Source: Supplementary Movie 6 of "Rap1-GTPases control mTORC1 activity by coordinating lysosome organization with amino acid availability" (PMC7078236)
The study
The authors work on Rap1A and Rap1B, two closely related small GTPases, in cultured human cells. They test whether these proteins have a role in how cells organise their lysosomes and in nutrient signalling through the kinase complex mTORC1, when amino acids are present or removed.

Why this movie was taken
It is one of a set of three short live recordings (control siRNA; control siRNA with starvation; Rap1A+B siRNA with starvation). This one shows U2OS cells transfected with siRNA against both Rap1A and Rap1B and starved of all amino acids for 6.5 h. Lysosomes are marked with LAMP1-mCherry (red); nothing else is labelled. Single panel, single confocal plane, live imaging at 37 °C. The printed clock gives seconds from the first frame, 0 to 239 s, about 1 s per frame over 240 frames; it does not show time since starvation began. Playback 8 frames per second. Scale bar 10 µm, in the first frame.

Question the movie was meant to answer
In starved cells lacking Rap1A and Rap1B, where are the lysosomes, what size and shape are they, and how do they move over about 4 min?

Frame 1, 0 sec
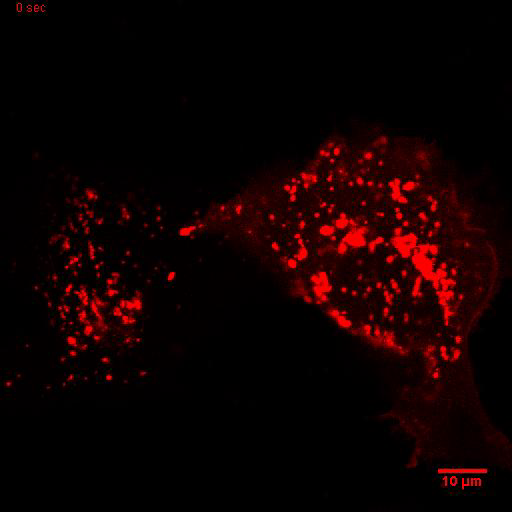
Lysosomes are acidic, degradative organelles that also serve as platforms for nutrient signalling: when amino acids are plentiful, Rag GTPases recruit mTORC1 to their surface. They travel on microtubules, outward with kinesins and inward with dynein. In many cultured cells, amino acid loss switches mTORC1 off, raises autophagy and TFEB-driven lysosome production, and gathers lysosomes near the nucleus (serum and amino acid withdrawal in HeLa cells does this, PMC4893818). The experiment asks whether that organisation still holds after siRNA against both Rap1A and Rap1B, in cells already starved for 6.5 h.

LAMP1-mCherry, a lysosomal membrane protein, shows an abundant lysosome population in two cells. In the brighter cell, lysosomes occupy most of the cell body, from single puncta of about 1 µm to bulky masses several µm across. One band of masses runs roughly 20 µm through the interior, while other groups lie against the cell margin, so the lysosomes are not gathered into one central cluster. The masses could be enlarged lysosomes or tightly packed small ones; saturated signal hides the boundaries. Faint LAMP1 outlines the cell's edge and protrusions, probably surface protein from overexpression. The neighbour holds smaller, dimmer lysosomes spread through the cell, denser in its lower half but without bulky masses, so expression or knockdown probably varies between cells. One frame without a control cannot assign any of this to Rap1 loss, and says nothing yet about motion.

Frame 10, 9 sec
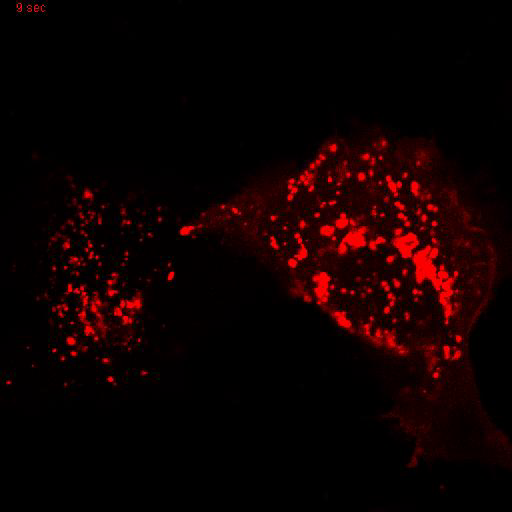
The brighter cell's lysosomes behave as two populations over these 9 s: the large masses stay nearly in place, while many smaller lysosomes shift by about 1-2 µm. The cell outline holds still, so these are movements within the cytoplasm. Near the upper margin, several puncta come to lie in a single file along the cell edge. Deeper in, a compact group loosens into two groups and then separate puncta, which shows that at least this mass was a cluster of lysosomes. A rod-like body 3-4 µm long, lying free beside the main band at first, joins it end-on by about 6 s; its far end then breaks off as puncta that stay behind, while the near part merges into the band by 9 s.

The puncta are probably carried by motors along microtubules, with the file perhaps marking a shared track. The masses may be tethered or too crowded to move. Because the rod split while docking, it was more likely a row of lysosomes than a retracting tubule, although a tubule that pinched would look similar; fusion cannot be told from docking here. Near the base of the lower protrusion another group forms an open U about 3.5 µm across. The neighbour's lysosomes also reshuffle without leaving their broad distribution. So starvation has not immobilised the lysosomes in either cell.

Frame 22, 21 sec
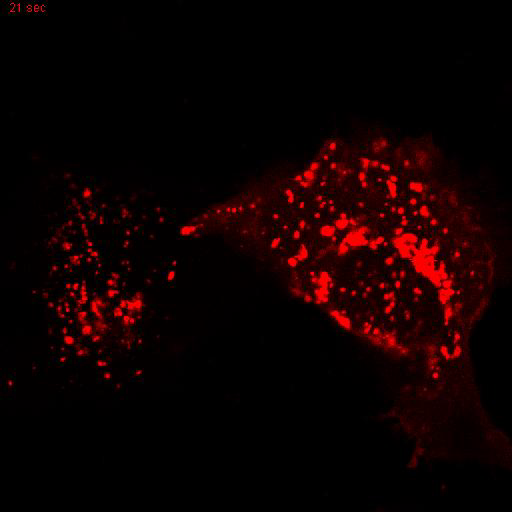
Small lysosomes keep regrouping around masses that hardly move, so contacts between lysosomes form and break within seconds. The file along the upper margin is a passing arrangement: by about 13 s its middle puncta have drawn together, and by 21 s a few larger bodies with gaps between them have replaced it. The main band, which had a narrow gap between two of its masses at 9 s, becomes continuous there from about 15 s, with short lobes projecting from its side. Both changes could be docking, homotypic fusion or simple crowding, since saturated signal and a single plane hide the membranes between neighbours.

In the protrusion toward the neighbouring cell, several small lysosomes now lie in a row, probably along microtubules running down its length, while the large body at its tip stays put, perhaps held there. No net flow toward the cell centre appears in 12 s: peripheral lysosomes persist in the brighter cell, and the neighbour's remain scattered as they jostle.

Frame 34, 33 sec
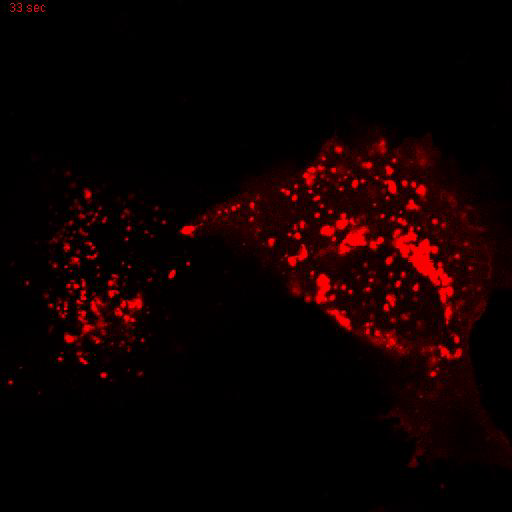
Lysosome traffic stays local: small lysosomes in the upper cytoplasm swap partners while the large masses keep their positions, so most displacement is reshuffling and there is no net inward transport. An elongated body near the upper margin gives way to separate puncta, and a short chain closer to the top breaks into spaced bodies, so both were probably clusters. A string of small puncta curves through this region around 29-31 s and is mostly dispersed by 33 s. Conversely, the ragged mass near the lower margin becomes smoother and more rounded, through compaction, fusion or a shift in focus. The row in the protrusion persists, which fits a shared microtubule track.

The main band and marginal groups arc around a rounded area where puncta move less. The diffuse LAMP1 haze is also weaker inside it than in the surrounding cytoplasm, so this is probably the nucleus, with those puncta above or below it. If so, part of what I called an interior band is perinuclear, though no nuclear marker confirms it. The neighbour's lysosomes remain scattered.

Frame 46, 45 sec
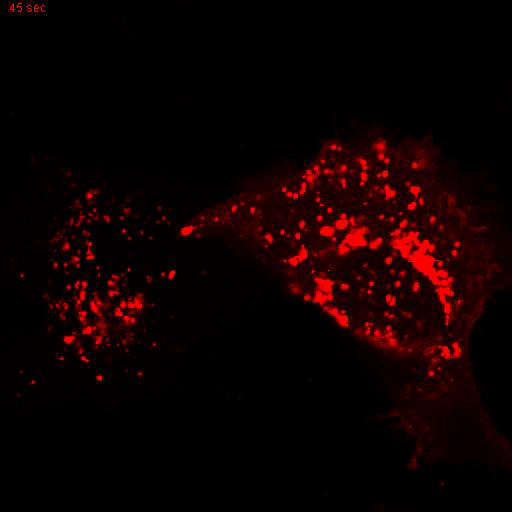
Clustering is reversible in the starved, siRNA-treated cell: lysosomes that had drawn together spread out again within seconds. The mass near the lower margin, which I described as becoming smoother and rounder, broadens from about 37 to 41 s into an angular, ragged body and stays so to 45 s. That favours packed lysosomes shifting against each other, or a change in focal level, over lasting fusion. Near the upper margin, a compact group loosens into a curved chain of puncta by 45 s, and the row in the protrusion thins to a few separated lysosomes while the tip body stays put.

In the neighbour, traffic is not only local. A lysosome that had sat at its far periphery makes a straight run of about 7 µm toward the cell body between 34 and 37 s, then creeps back outward by about 3 µm. A mean speed near 2.5 µm/s and a sudden start and stop point to motor transport, probably dynein.

Within the rounded area, several puncta keep nearly the same positions for the whole 12 s, consistent with confinement above or below a nucleus. The surface LAMP1 that drew a smooth curve along the outer margin breaks into irregular folds by 45 s, so that edge is probably ruffling. The main band holds its place, and neither cell shows net gathering toward its centre.

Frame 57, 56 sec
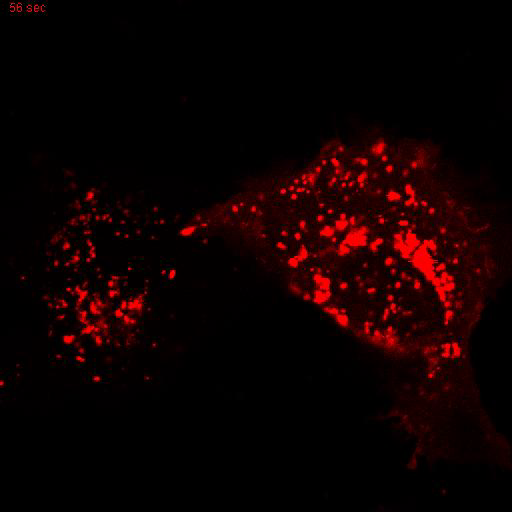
Lysosome clusters in the starved, siRNA-treated cell remodel in place: the main band keeps its position while its edges change, which fits many lysosomes packed together better than one fused body. A notch deepens at its upper end, and its tapered tail becomes separate rounded bodies by 56 s. The lower-margin mass, broad at 45 s, narrows into an upright, lobed body, again without lasting fusion. Near the upper margin, the chain spreads into a looser field of small puncta, whereas a pair of larger bodies deeper in forms by about 50 s and stays close. In the rounded area, a compact body gives way to a short chain, so the lysosomes there also regroup and are less confined than I said.

In the neighbour, the lysosome that had run inward now returns: it travels about 6 µm outward in 4 s, from 49 to 53 s, and stops at the edge of the field. At about 1.5 µm/s, briefly over 2 µm/s, this is motor transport, probably by a kinesin, so the same organelle has now been carried both ways under starvation. In the protrusion of the brighter cell, a small lysosome steps outward by about 2 µm around 50-53 s and halts just behind the tip body. Neither cell gathers its lysosomes centrally.

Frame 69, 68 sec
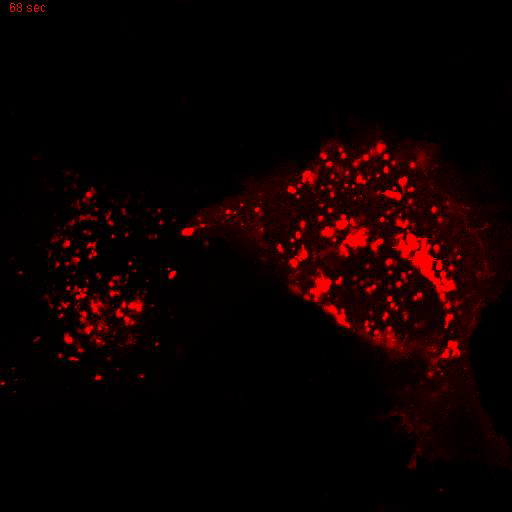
Small lysosomes in the starved, siRNA-treated cell pull together again along the upper margin. The loose puncta there at 56 s draw into two compact bodies by about 62 s, which persist to 68 s. Since similar groups here have dispersed before, this is probably clustering rather than fusion, though unresolved membranes leave fusion possible. Assembly takes only a few seconds, and the positions then hold, a pattern expected if short motor-driven runs alternate with pausing or tethering.

The pair of larger bodies deeper in does not stay intact: one lengthens into a tapered rod by about 60-62 s while its partner lies apart, so I overstated the stability of their contact. The rod could be a stretched lysosome or several in line. The lower-margin mass compacts again, while the central masses and main band barely move.

In the neighbour, a lysosome remains at the outer edge of the field where one appeared to arrive earlier, so it has probably paused. Neither cell shows net inward gathering.

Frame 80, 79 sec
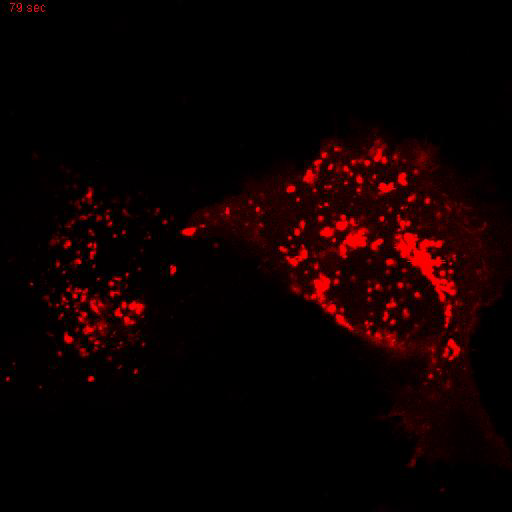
Lysosomes in the starved, siRNA-treated cell keep making contacts that last only seconds. The tapered rod deeper in the upper cytoplasm meets its partner by about 72 s, forming one continuous arc, but by 79 s they are two compact bodies again. This argues against completed fusion and fits docking or a brief "kiss-and-run" contact, which LAMP1 alone cannot tell apart.

The main band holds its position yet grows a side lobe toward the outer cytoplasm over the last few seconds. Small lysosomes lay just outside it beforehand, so they have probably joined its edge. Near the base of the lower protrusion, the group that formed an open U at the start, and has since drawn into a lobed mass, now opens into a ring about 3 µm wide around a dark centre. Its repeated rearrangement favours lysosomes packed around a gap, though the limiting membrane of one swollen lysosome could look the same at this moment.

In the neighbour, the lysosome at the field's edge now sits about 1 µm farther in, so its pause has probably ended. Neither cell shows net gathering.

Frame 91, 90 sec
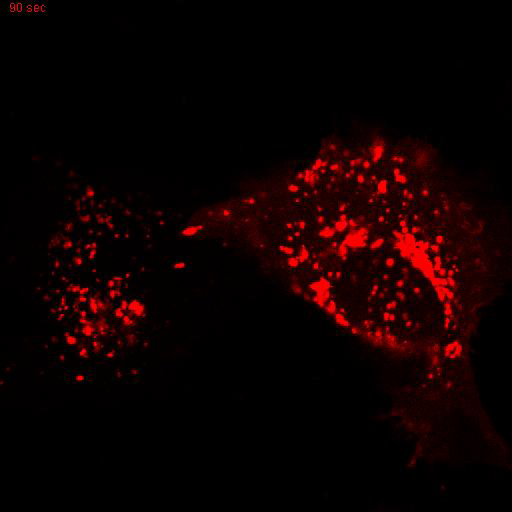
Lysosomes around the main band detach again, so joining a mass is reversible here. The side lobe I described at 79 s breaks into separate puncta by 90 s, and the band's upper end and thin tail also become beaded while its core stays put. This strengthens the view that its margins are docked lysosomes rather than one fused membrane. The ring near the base of the lower protrusion persists and becomes rounder. At the tip of the other protrusion, the small lysosome that had halted behind the tip body joins it from about 86 s, lengthening it from roughly 3 to 4.5 µm.

The neighbour moves lysosomes farther. The one at the edge of the field runs inward over about 10 µm between 79 and 84 s, at close to 2 µm/s, and dims as it nears the main population. This is its second inward run, and its speed again suggests a motor, probably dynein. Another at the lower edge shifts about 2 µm in smaller steps.

The isolated body between the two cells, nearly still until about 70 s, moves almost 2 µm toward the brighter cell and turns its long axis, perhaps along a microtubule. Neither population as a whole gathers centrally.

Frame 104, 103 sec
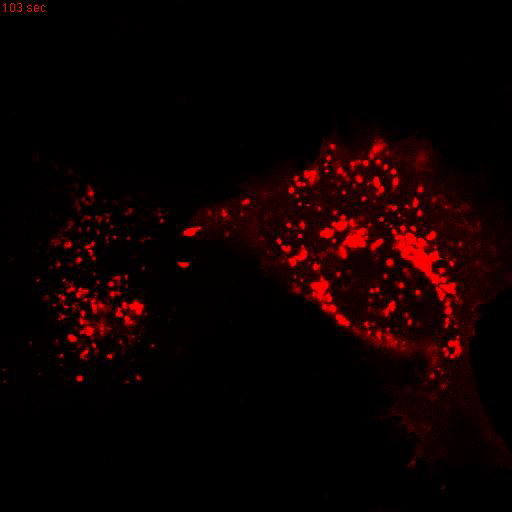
Lysosomes near the base of the lower protrusion now come apart, which helps settle what the ring was. It stays closed until about 95 s, opens on one side from about 97 s, and by 103 s is an irregular hook with separate puncta beside it. That favours several lysosomes packed around a gap over one swollen organelle, though a tilt out of the focal plane could also break the outline; I overstated its stability at 90 s.

Inside the rounded area, small lysosomes do the opposite: a beaded group draws into a short rod by about 95 s that lasts to 103 s, so it is docked or fused. Puncta beside the main band regroup into lobes along its outer side, again without moving its core. Close to the upper margin, a file of small lysosomes reaches toward the cell edge by 103 s, probably along a microtubule.

The neighbour's lower-edge lysosome stays put after its burst, consistent with run-and-pause transport. Neither cell gathers its lysosomes centrally.

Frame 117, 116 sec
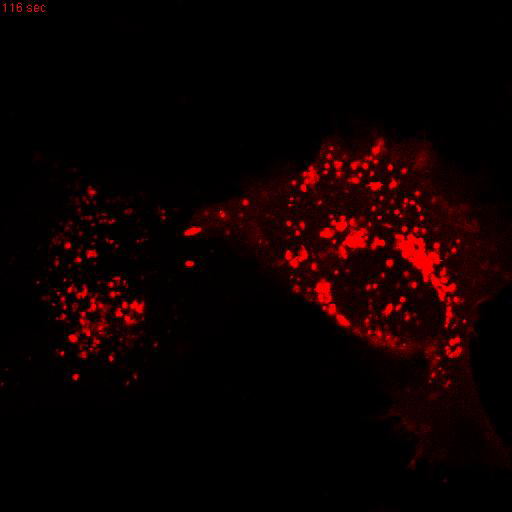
Lysosomes at the base of the lower protrusion keep coming apart, which strengthens the case that the ring was a cluster around a gap. The hook is nearly a ring again around 105-107 s, then by about 112-116 s divides into separate upper and lower groups. One swollen organelle would be unlikely to open, re-form and split this way.

Along the lower tail of the main band the reverse happens: the beads draw into a thin, nearly continuous rod from about 110 s. They may be aligning along a microtubule, or have been joined by a tubule. Between the band and the upper margin, a few larger lysosomes give way to a loose arc of small puncta, probably as clusters disperse.

The rod in the rounded area survives beyond 20 s, making it one of the longer-lived contacts, or a genuinely elongated lysosome. The band core and the protrusion's tip body stay put. The neighbour's lysosomes only jostle, and neither cell gathers them centrally.

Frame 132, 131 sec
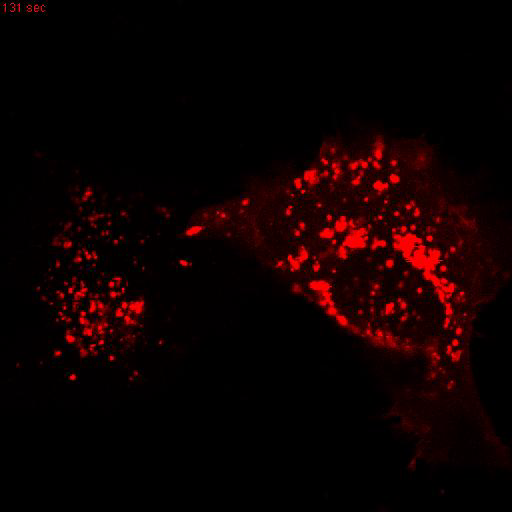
Lysosomes in the starved, siRNA-treated cell rearrange within their clusters. The lower-margin mass, upright at 116 s, loosens around small gaps by about 119-122 s. From about 125 s its upper part is a wedge pointing toward the cell edge, continuous with the row of lysosomes along the margin. Such loosening and reshaping again favours packed organelles over one fused body.

The main band bulges outward midway along its length from about 125 s while its core stays put, probably as lysosomes dock there. Its thin tail breaks back into beads by 131 s, which argues against a lasting tubule. At the base of the lower protrusion, one lysosome separates from the upper group and by 125 s stands well over 1 µm away, direct evidence that the former ring contained separate organelles; those left behind form an incomplete ring around 125-129 s, then compact. The rod in the rounded area becomes a compact body, so I overstated the case for a genuinely elongated lysosome; rotation or a focal shift could also explain the change.

The isolated lysosome between the cells shifts about 1.5 µm toward the neighbour in the last few seconds, after a long pause, as run-and-pause transport would produce. Neither cell gathers its lysosomes centrally.

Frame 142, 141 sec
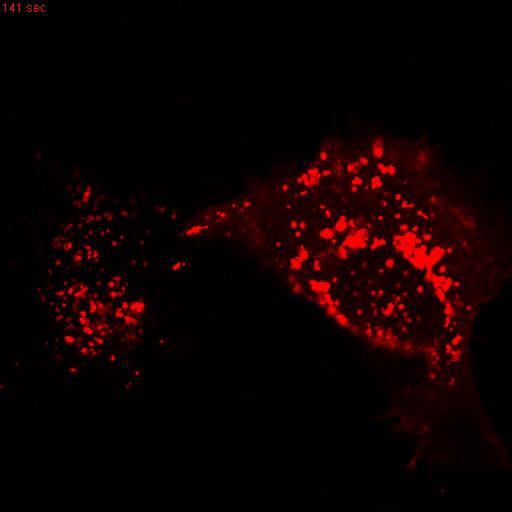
Lysosomes at the edge of the main band stay docked for longer this time. The outward bulge noted at 131 s sharpens by about 138 s into a distinct arm, joined to the band at its base, and below it the beads draw into a broader mass. The core does not move, so the band again changes at its margins, by docking, or by fusion that LAMP1 cannot confirm. Outside it, a small group of lysosomes spreads into a loose diagonal file, while near the upper margin scattered puncta thin out beside a compact cluster. Clustering and dispersal therefore still run side by side.

The isolated lysosome between the cells hovers until about 138 s, then moves another 1.5 µm or so toward the neighbour within 3 s, and a faint small body trails it. Two short steps in the same direction with a pause between fit run-and-pause transport on a microtubule. The neighbour's lower-edge lysosome shifts a little over 1 µm inward and dims, ending its long pause, but the population around it stays scattered. Neither cell gathers its lysosomes centrally.

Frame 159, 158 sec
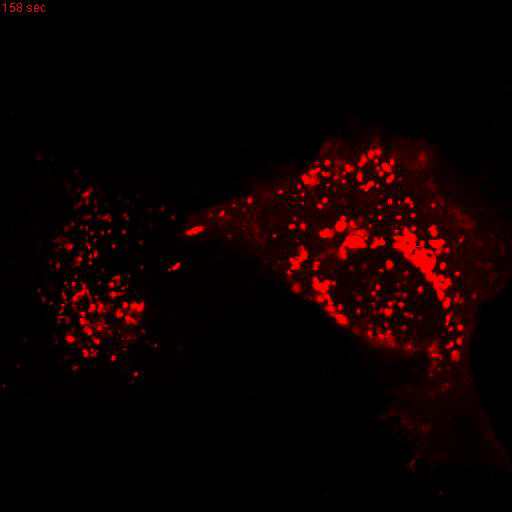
Lysosomes docked on the main band come loose again in the starved, siRNA-treated cell. The arm that had sharpened by 138 s shrinks within a few seconds, and by about 150 s separate bodies lie beside the band while its core holds its position. This favours docked lysosomes over a fused extension, so I made too much of its longer docking at 141 s. Below, the cluster along the thin tail also spreads into distinct round bodies.

Near the upper margin, the larger bodies rearrange into a diagonal file reaching toward the cell edge by about 150-152 s, then into an open loop of puncta by 158 s. A shared microtubule could explain the file, but its brevity suggests lysosomes switch tracks or detach quickly.

The tip body in the protrusion stays put, and the isolated lysosome between the cells nearly stops, consistent with another pause. The neighbour's lysosomes only jostle. Neither cell shows net gathering.

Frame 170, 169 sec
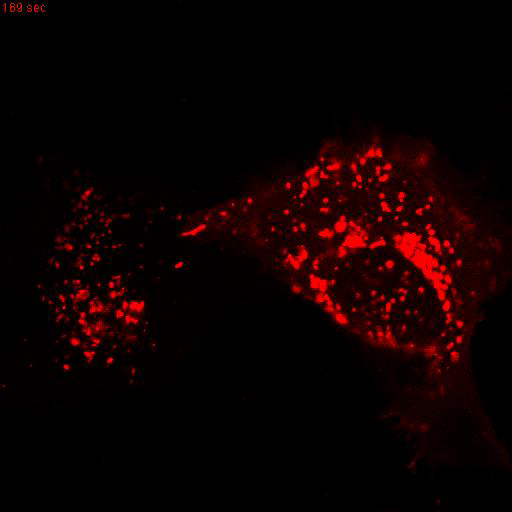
The lysosomal body in the protrusion now lengthens on its other side. It draws out toward the protrusion's tip: a thin extension appears from about 161-163 s and takes it from roughly 4 to 5 µm by 169 s, while its inner end stays put. A motor could be pulling a tubule along a microtubule while the rest stays tethered. A small lysosome leaving a docked group would look similar, and this body has already taken in one lysosome from the cell-body side, so a row of docked lysosomes is at least as likely.

At the upper margin, the loop of puncta changes shape as lysosomes shift. Beside it, a compact cluster opens by 167-169 s into short files, again as packed lysosomes would. Along the main band, the bodies that came loose now form a beaded row beside the unmoved core.

The isolated lysosome between the cells shifts back less than 1 µm, away from the neighbour, and shortens; this may be a motor reversal or rotation. The neighbour's lysosomes make small local shifts, and neither cell gathers them centrally.

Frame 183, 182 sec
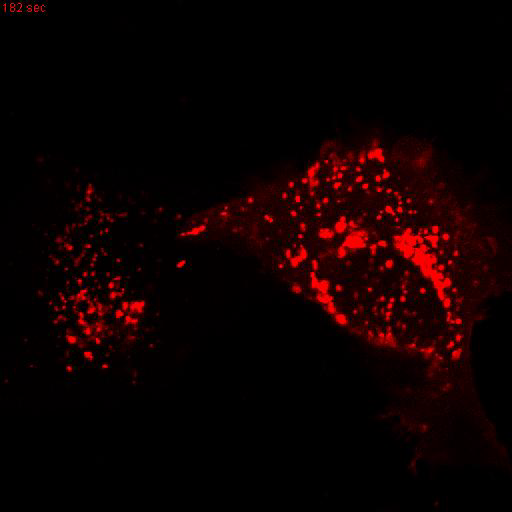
Lysosome clusters at the upper margin disperse widely in this interval. The loop of puncta loses its shape by about 173 s, the short files beside it break up, and from about 176-178 s many small lysosomes fill the cytoplasm between two compact groups that stay at the cell edge. This looks like undocking followed by short motor-driven steps. Some puncta may simply have entered the focal plane, but their spread over several µm, with no drift toward the centre, again argues against net inward transport.

Beside the central mass, a short rod becomes beaded and is two separate bodies by 182 s, so it was probably two docked lysosomes. The main band keeps its core while puncta gather at its upper outer edge.

In the protrusion, the body's thin extension persists for more than 10 s, but from about 179 s its outer end is a distinct bead joined to the body by a thin link. That leans toward a small lysosome lined up on the same track, although a tubule with a swollen end remains possible. The isolated lysosome hardly moves, and the neighbour's lysosomes make only steps of about 1 µm.

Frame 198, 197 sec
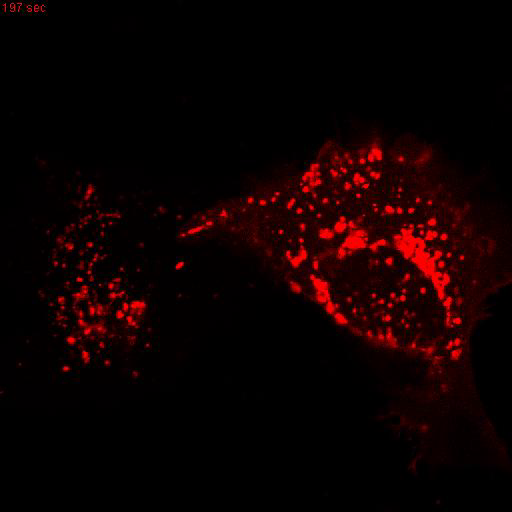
Lysosomes scattered below the upper margin gather again, so the wide dispersal seen at 182 s was temporary. By 197 s many puncta sit in two loose groups, one a beaded cluster against the margin and one slightly deeper, while the cytoplasm nearer the central masses thins out. Individual puncta stay visible in both, which fits docking rather than fusion.

Beside the central mass, the two bodies that had separated form one short rod again by about 190 s, consistent with repeated docking; an elongated lysosome shifting through the focal plane could look the same. In the rounded area, a short file of puncta breaks into scattered bodies.

The protrusion's tip body resolves into a row about 7 µm long. The outer bead is nearly free of it by 190 s, and from about 192 s another punctum sits at its inner end, leaving a thin rod of about 4 µm between them. Lysosomes aligned on a shared microtubule explain this best, though a tubule pinching at both ends cannot be excluded. Near the protrusion's base, puncta also line up. The main band's core and the isolated lysosome hardly move, the neighbour's lysosomes stay scattered, and neither cell shows net gathering.

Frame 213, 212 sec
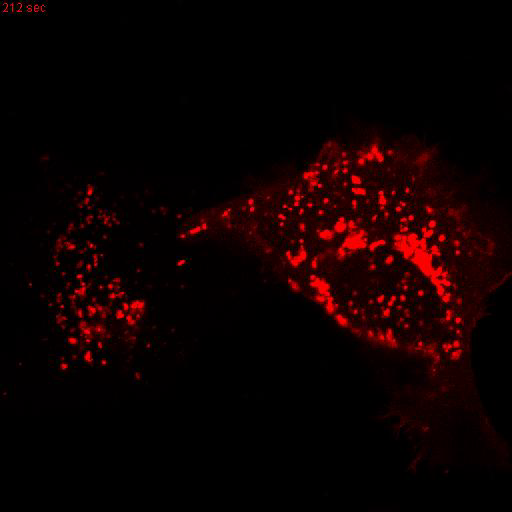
The lysosomes lined up near the tip of the protrusion stay in a row but change spacing. The inner punctum draws back against the rod by about 204-205 s, and the outer bead stays apart; by 212 s a short body of about 4 µm has separate puncta at both ends. This further favours lysosomes on a shared track, although a tubule that had pinched into pieces would leave a similar pattern.

The two gatherings near the upper margin also loosen. From about 204 s the deeper one reduces to a few compact bodies, while small lysosomes spread between the marginal cluster and the protrusion's base, probably by short motor-driven steps. The main band's tail separates into distinct bodies, its core unmoved. By contrast, the short rod beside the central mass has lasted about 20 s, so it may be stably docked or a single elongated lysosome.

In the neighbour, a thin file breaks into puncta. Neither cell gathers its lysosomes centrally.

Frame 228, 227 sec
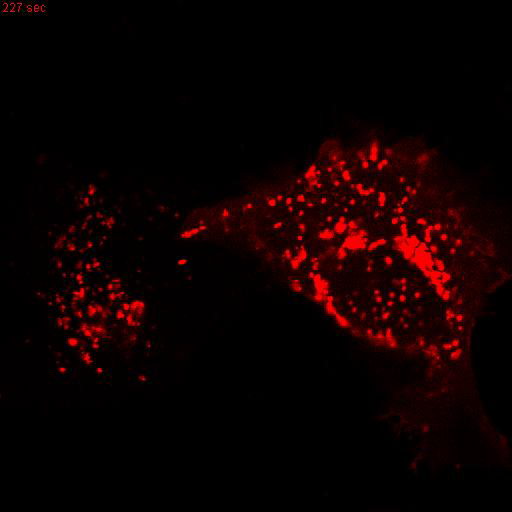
Lysosomes now extend the main band toward the upper margin. From about 217 s, small lysosomes line up at its upper end into a beaded file several µm long, which touches the band and is still there at 227 s, while the core stays put. A microtubule running out of the cluster would explain the alignment, though the direction of travel along it cannot be read. Another row of puncta forms from about 220 s at the base of the protrusion, probably on tracks that run into it.

At the protrusion's tip, the separated puncta and the shortened body form a nearly continuous tapered rod again. This splitting and rejoining further supports docked lysosomes sharing a track over a single tubule. In the rounded area, a compact group disperses into separate puncta. The short rod beside the central mass has now lasted more than 30 s.

The neighbour's lower-edge lysosome shifts about 1 µm outward, the rest stay scattered, and neither cell shows central gathering.

